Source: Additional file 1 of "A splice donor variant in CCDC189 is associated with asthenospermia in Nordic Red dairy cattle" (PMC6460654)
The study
The authors examine semen from two related young Nordic Red dairy bulls whose ejaculates did not meet an artificial insemination centre's requirements. They compare it with semen from normal control bulls of the same breed and look for a genetic cause.

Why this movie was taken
It documents frozen semen from one of the two affected bulls after thawing; a companion movie (Additional file 2) shows a normal control bull. It is a single-panel light microscope view of spermatozoa (heads and tails), with no fluorescent marker described; the colours do not report any molecule. The paper's motility analysis used thawed semen under a coverslip on a 38 °C plate with a 10x phase contrast objective, but it does not say whether this movie came from that set-up. No drug treatment is mentioned. Frame interval, duration and scale are not given, and no clock or scale bar is visible in the frames supplied.

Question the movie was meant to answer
How do the thawed spermatozoa of this bull behave, in their heads, their tails and their position over time?

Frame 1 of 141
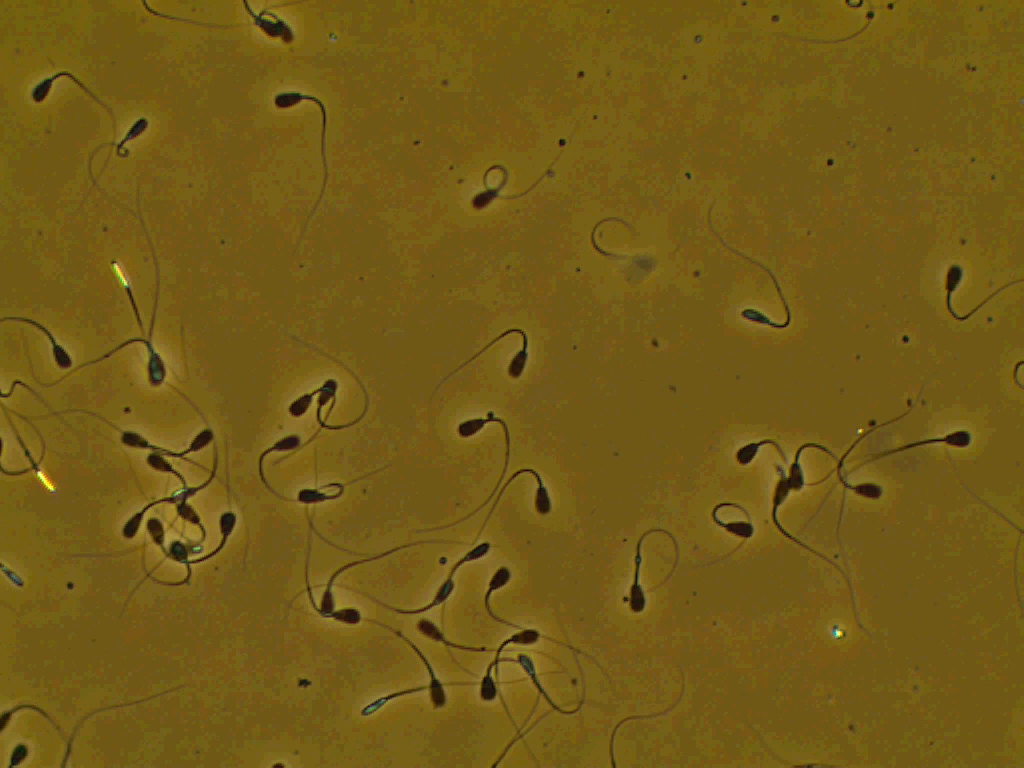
These are thawed bull spermatozoa, each a compact head of condensed DNA joined by a neck to a flagellum. The flagellum's first stretch, the midpiece, is wrapped in mitochondria; beyond it lies the long, thinner principal piece. In normal sperm, dynein motors burn ATP to slide the axoneme's microtubule doublets against each other. Alternating the active side sends bends down the tail, which push the cell forward and roll its head. The movie tests whether this bull's sperm still do this after freezing and thawing.

Most heads keep the smooth, paddle-like outline of bull sperm, and the narrow, bright ones are probably turned edge-on, so gross head shape looks largely preserved. The tails stand out: many cells curve sharply within the midpiece into hooks, and several close into loops beside the head. One carries a small bead along its proximal tail, possibly a retained cytoplasmic droplet. Some cells lie with heads and tails tangled together.

A single frame cannot separate a passing beat from a fixed bend. If the hooks persist, a flagellar defect, or membrane and osmotic damage from thawing, could explain them; if bends travel and heads advance, the motor is working.

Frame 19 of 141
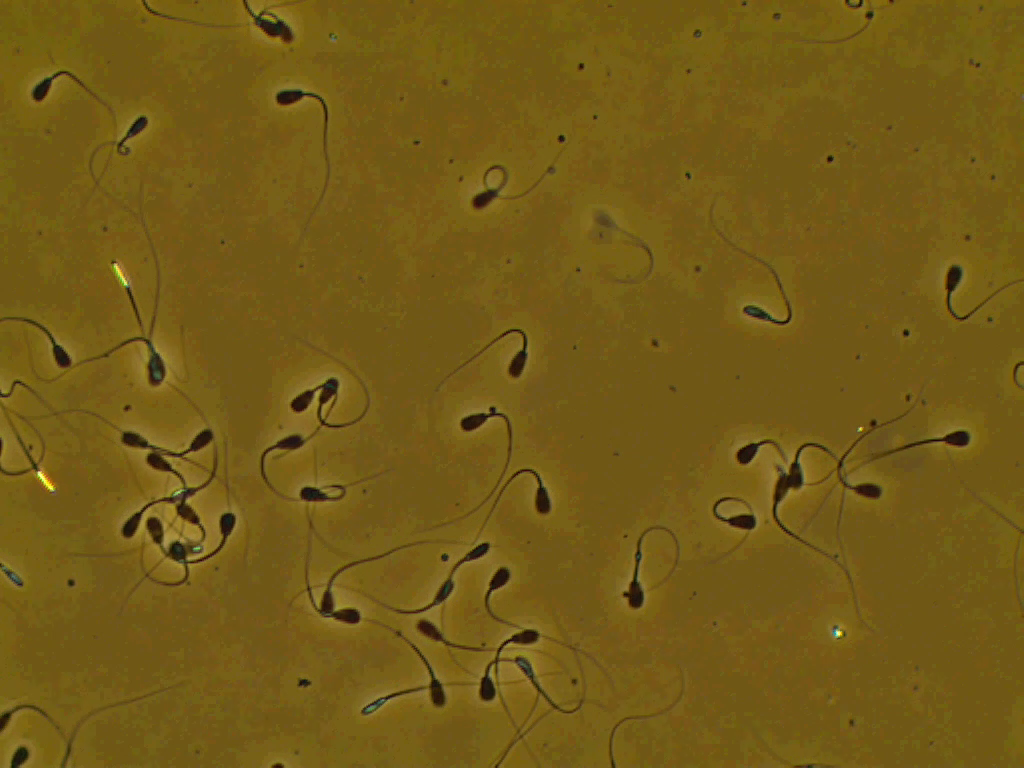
Nearly all the sperm are holding one flagellar shape instead of cycling bends along the tail. The midpiece hooks and head-side loops persist almost unchanged, so they look like set bends and not beats caught in passing. Attachment to the glass could hold heads in place, but would not by itself stop free tails from beating.

One cell in the open area does move. Its head swings through roughly 150° and ends about two head lengths from its start, but unevenly: it turns quickly, almost stops for about eight frames with its tail coiled into a ring, then turns again. The proximal bend always lies on the same side. Beyond it, where the far tail crosses back over the neck during the pause, the flagellum curves the opposite way, so a reverse bend exists but only near the tip. Brief openings of the coil come and go within a frame or two.

Some hooked neighbours and free particles drift slowly the same way, a small fraction of a head length, while attached cells do not move. So there is weak flow, far too slow to spin this cell; lopsided dynein-driven bending probably does. Thaw damage and an inherited flagellar defect remain possible causes.

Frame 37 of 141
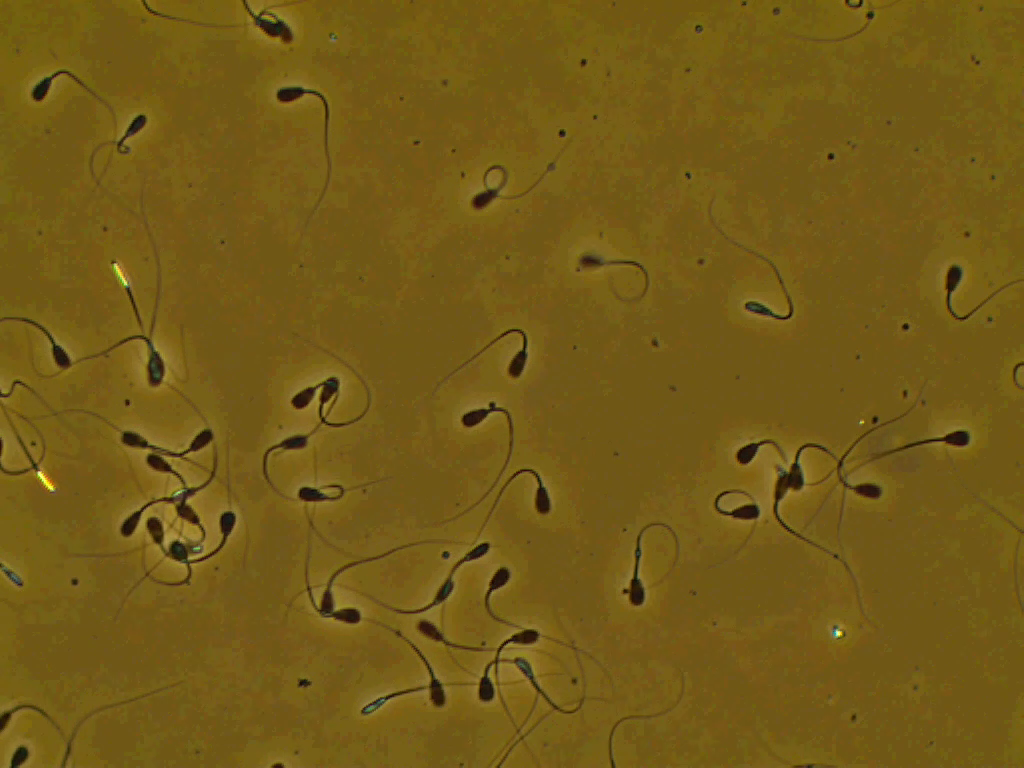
The free cell is spinning in place: its head sweeps through a little more than one full turn, always in the same overall direction, and ends less than two head lengths from where it began. The head points outward throughout, so the cell pivots around its own curved tail instead of swimming along a circle.

The flagellum curls to one side and opens at least four times in these eighteen frames, each opening lasting only a frame or two, so the beat may be faster than the frames can follow. The head gains most of its angle as the tail re-curls and little as it opens, which ties the rotation to bending and makes passive tumbling unlikely. The proximal bend never flips to its mirror image. When the coil is tight, the faint far tail crosses the neck and curves the other way, so the opposing bend is confined to the distal flagellum. I see no sign of the head-rolling of normal swimming, though tilting through focus hides some detail.

Elsewhere hooks and loops keep their shape. One looped sperm beside the tangled group pivots slightly, loop intact, while shifting with the slow drift that also carries free particles. The defect's cause remains unresolved.

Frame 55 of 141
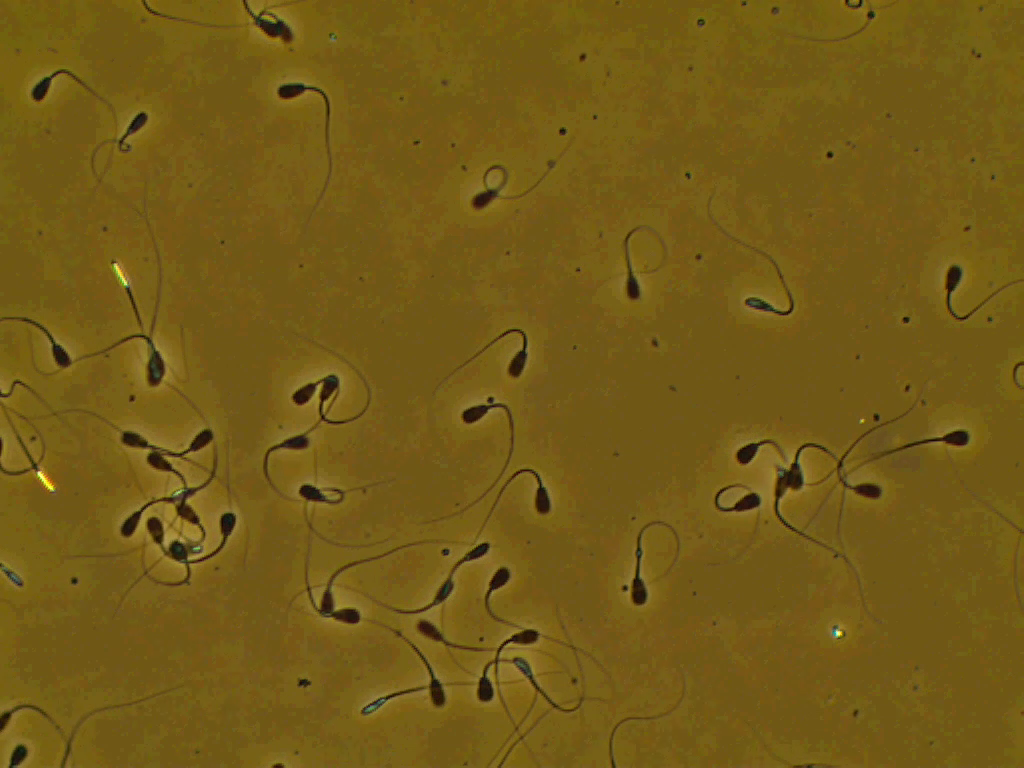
The free sperm's turning has nearly stalled. Early in the interval it pivots about another quarter turn, in two steps: each time the tail opens to an arc with the head hardly moving, then re-curls while the head swings and smears. For the remaining frames, roughly thirteen, it holds a tight coil and creeps round by only about 25–30°. Turning slows just as the tail stops re-curling, which fits the idea that flagellar bending drives the rotation. The open arc is seen with the head fairly sharp, so tilt alone does not explain the flattening.

The pause is not a simple frozen hook. The far tail emerges on the other side of the neck, curves in the opposite sense and slowly swings outward from the head, so a distal reverse bend is present even while the main bend is held.

One possibility is that the cell has settled flat against the glass and is held by drag or adhesion. Another is that its dyneins are stuck at one end of the bending cycle or short of ATP; in other sperm, raised calcium can arrest flagella in a cane-like bend. The movie cannot separate these.

The looped sperm beside the tangled group again pivots slightly with its loop intact. No other tail visibly propagates bends, and no cell swims forward.

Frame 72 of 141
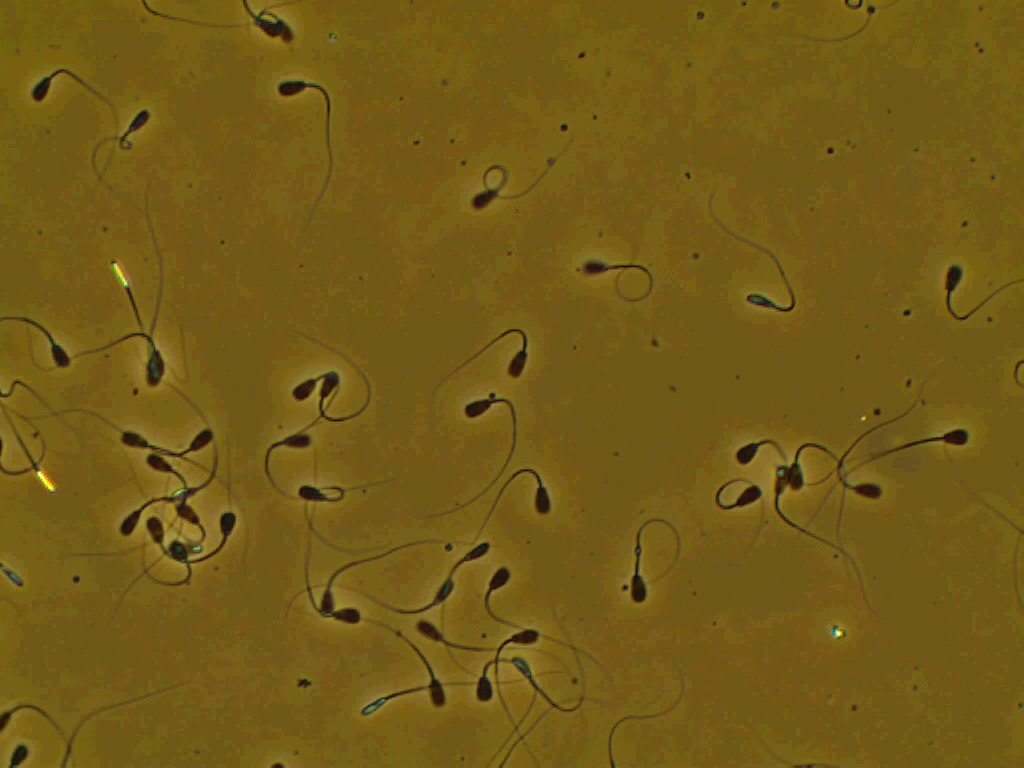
The free sperm has resumed turning, so its stall was a pause, not a lasting motor failure. Its head sweeps counterclockwise through about three-quarters of a turn and ends less than two head lengths away, again pivoting without progress. That makes firm adhesion, permanently locked dyneins or exhausted ATP poor explanations for the earlier stop.

The restart comes as quick alternation, not one slow stroke: the tail springs open and re-curls four times in about ten frames. The head hardly turns, or slips back a little, each time the tail opens, and jumps forward, sometimes by more than 50°, as it curls again. Curling therefore looks like the stroke that turns the cell, and opening like a weak recovery. For the last several frames the tail stays coiled and turning slows, ending with a closed ring.

The open arc is seen with a sharp head, so tilt is not the cause. In the final ring the far tail crosses the neck and bends the other way, so the opposing bend does form, but only distally. Probably dyneins on one side dominate the proximal flagellum; elastic recoil could do part of the opening.

The other sperm keep their hooks and loops, with only slow drift and no visible beating.

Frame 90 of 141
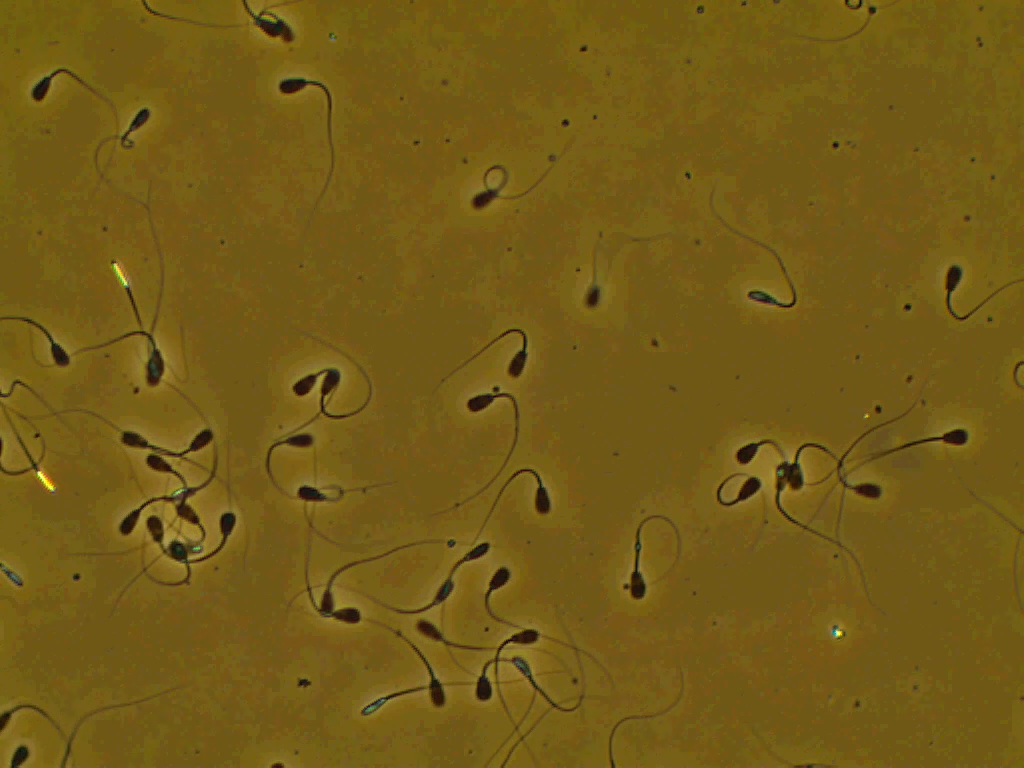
The free sperm keeps spinning without a long pause, so its flagellum still has energy and working motors but converts them into rotation, not travel. Its head sweeps counterclockwise through about one and a quarter turns, the most of any interval so far, and finishes only about one head length away.

The tail now alternates between a coil and an open L or arc almost every frame or two, opening at least seven times in these eighteen frames. With shapes changing that fast, the frame rate probably misses strokes, so the true beat frequency cannot be read from this movie. Averaged over the interval the turning looks steady, but it comes in steps: the head usually advances 30–60° as the tail curls and about 10° or less as it opens. When the tail curls the head is smeared and the tail is often sharp; when it opens the tail is smeared, as expected if the two ends swing in alternation.

The main bend always lies on the same side; fast openings are too smeared to judge the tip. Probably dyneins drive one proximal bend strongly while the opposing bend stays weak there, perhaps because the axoneme is stiff or misassembled.

The other sperm keep their hooks and loops, apart from slight pivoting of the looped cell beside the tangle.

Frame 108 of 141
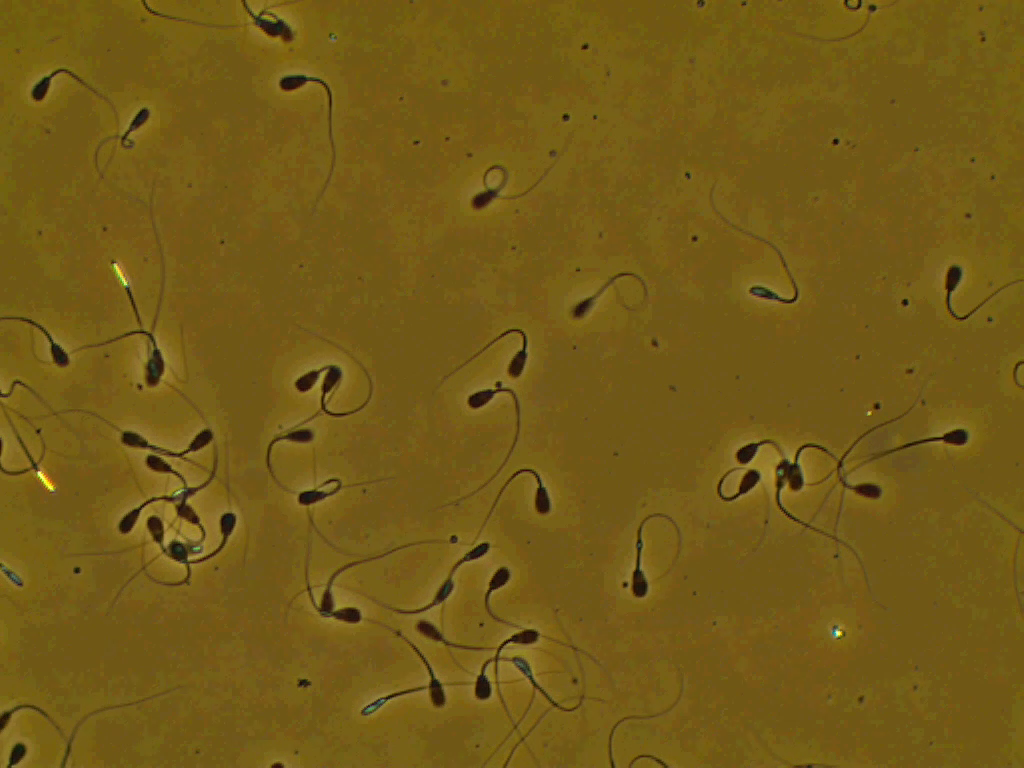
The free sperm is still cycling its flagellum and turning on the spot, now about five-sixths of a counterclockwise turn that ends within a head length of its start. It begins open and then alternates between hook and open arc several more times, so the bend cycle is far shorter than a turn. Two slow spells interrupt it: for about five frames early on, and for about three near the end, the head hardly advances, and the tail makes at most shallow changes around a loose or closed hook. Between them the head jumps forward by roughly 50° each time the tail re-curls and slips back slightly as it opens.

The head smears mainly as the curl forms, consistent with a quick sideways swing of the head, perhaps with some tilt out of plane. The main curve again stays on one side. A plausible reading is that dyneins drive the curl and a weaker counter-stroke or elastic recoil opens it, without an equal bend near the head to balance the thrust.

One sperm with a narrow midpiece loop rocks to and fro by some tens of degrees with its loop closed, more jerkily than its neighbours. Fluid jostling of a tethered cell could do this, as could a faint tail twitch. An arched tail starts to enter at the field's edge. No cell swims forward.

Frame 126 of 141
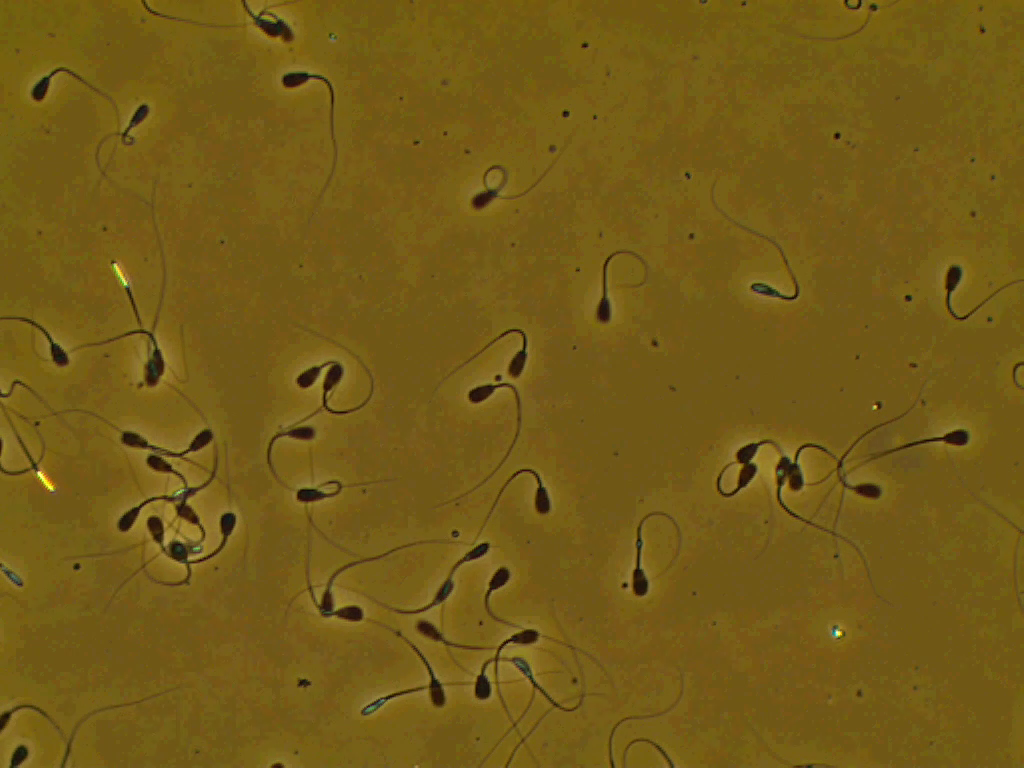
The free sperm is still spinning its motor output away: its head sweeps a little more than one counterclockwise turn and ends less than a head length from where it began. The flagellum opens into an arc or L and re-curls about six times in that turn, so several bend cycles go into each rotation. The head advances mostly in jumps as the tail re-curls, by up to about 50°, and much less as it opens; the turn slows but does not stop as the coil tightens near the end.

The main bend keeps to the same side. In one opening the tail forms a clear S, its far part curving opposite to the main bend. With the reverse curve seen earlier beyond the tight coils, this shows that the opposing bend is present but limited to the distal flagellum, where it cannot balance the strong proximal curl. Tilt could alter its apparent size but is unlikely to create it every time.

The tail at the field's edge arches further into view, moving faster than the general drift, so it is either flexing or pivoting about a hidden head. The narrow-looped cell keeps rocking. The other hooks and loops persist, and no sperm swims forward.

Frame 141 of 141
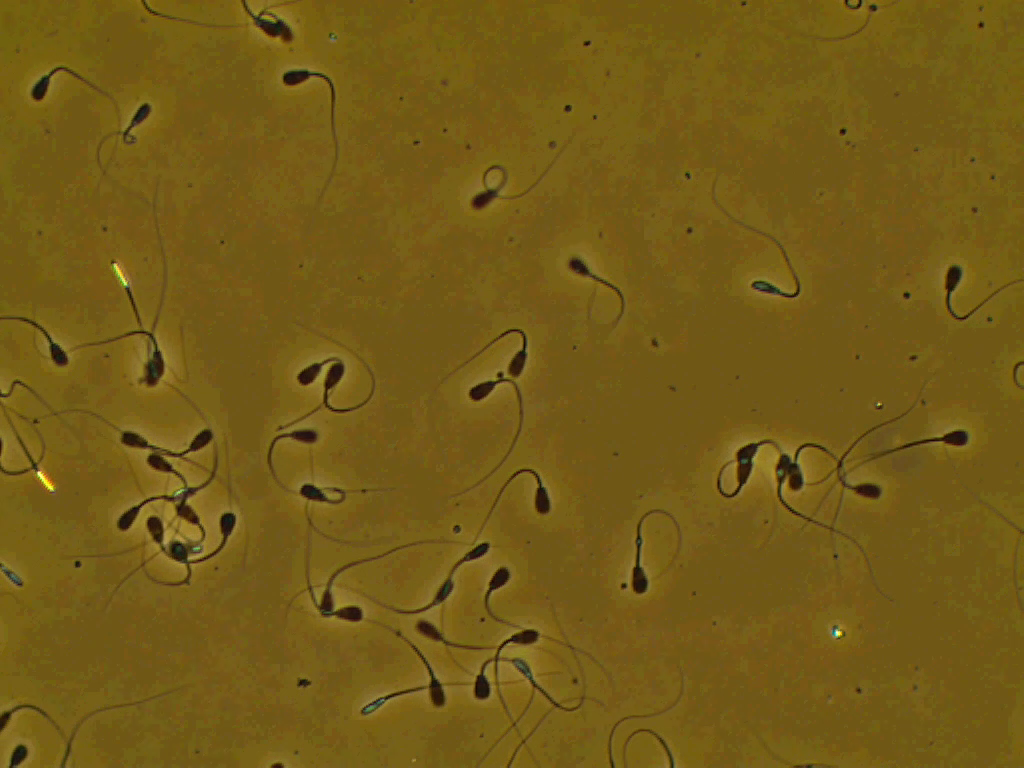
The free sperm keeps cycling its flagellum to the end, turning about two-thirds of a revolution counterclockwise around a nearly stationary centre. Two spells with the tail held in a coil, each about three frames, bring little rotation; between and after them the tail opens and re-curls at least twice, always with the main bend on the same side. The cell barely turns, or slips back, during each clear opening and pivots as the bend re-forms. That agrees with the earlier strokes: curling is probably the dynein-driven power stroke, and opening a weaker recovery. Out-of-plane motion may add to it.

The looped sperm beside the tangle has pivoted and drifted until its head overlaps a hooked neighbour's, its loop intact, and the narrow-looped cell rocks back the other way. The tail at the field's edge slides further in. The other hooks and loops persist.

Across the movie, heads stay largely well shaped and no sperm swims forward. The one clearly active cell shows that motor activity can survive thawing, yet yields only rotation. In the thawed semen of the companion control bull many sperm swim forward and still cells mostly hold straight or gently curved tails, so freezing alone is an unlikely cause. Abnormal flagellar structure fits better, though this movie does not show it.

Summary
A sperm swims when dyneins on opposite sides of the axoneme take turns sliding its microtubule doublets, so that alternating bends run down the tail. In this thawed sample, that cycle produced no forward swimming from frame 1 to 141. Most heads kept a normal paddle-like outline, while many flagella held midpiece hooks or head-side loops throughout.

One unattached sperm was clearly active. It made about six and a half turns in one direction, almost on the spot, while its tail repeatedly curled and opened on the same side, often every frame or two. The head advanced about 40° per frame as the tail re-curled but only about 7° as it opened, so the curl is probably the power stroke. It paused briefly around frames 8–16 and longer around frames 42–56, then resumed and was still turning at frame 141. Its dyneins therefore probably still had ATP, but without a strong opposing bend near the head the work became rotation.

Several fixed-shape sperm and free particles drift slowly the same way, by up to about one and a half head lengths over the movie. Their displacement is probably passive. The spinner's centre instead shifted about one head length the opposite way.

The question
The movie answers the descriptive question clearly for most visible cells. Heads are mostly well shaped, tails are mostly locked in hooks or loops, and positions change only by slow drift, rocking or pivoting (compare frames 1, 72 and 141). The exception is the spinning sperm, whose reshaping tail and turning head appear in frames 1–41 and 57–141. In the companion control, well over a third of detected heads shift visibly between successive frames and many swim forward; here only about one in forty does, essentially the spinner.

It answers only partly whether tails are truly immotile, because distal tails are faint and tangled, and small or fast beats could be missed. It cannot say why they fail. The control makes freezing alone unlikely, but one bull and one field per group, with no pre-freeze semen or ultrastructure, cannot prove an inherited axonemal defect.

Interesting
1. The spinner's proximal bend never reversed, but its distal tail did: a reverse curve shows beyond the tight coils (frames 8–13, 25, 47–56, 72) and in an S-shaped tail at frame 111. The opposing bend may therefore form but fail to balance the curl near the head. In healthy bovine semen a small fraction, under 5%, also beats with the midpiece bent to one side and swims in circles (PMC8387022), and the control contains a circling cell on a much wider path. I am confident of the asymmetry, not its cause. High-speed imaging of many cells, ATP-reactivated demembranated sperm and cross-sectional electron microscopy would test it.

2. Hooks and loops recur near the midpiece, suggesting weakness there or osmotic coiling after thawing. Still sperm in the thawed control mostly have straight or gently curved tails, which favours a trait of this bull. Compare fresh, thawed and osmotically matched semen from this bull and controls, then examine midpiece ultrastructure.

3. The looped sperm beside the tangle pivoted roughly a quarter turn from frame 1 to 141 with its loop intact, at a steady pace and in step with the drift, so passive turning around a tethered tail is probably sufficient. A narrow-looped cell instead rocked irregularly by tens of degrees, several times more jerkily than attached or drifting neighbours; weak distal beating or jostling could explain it, and my confidence in either is low. Repeat in a sealed, flow-free chamber with tracer beads, comparing live sperm with ATP-depleted ones.

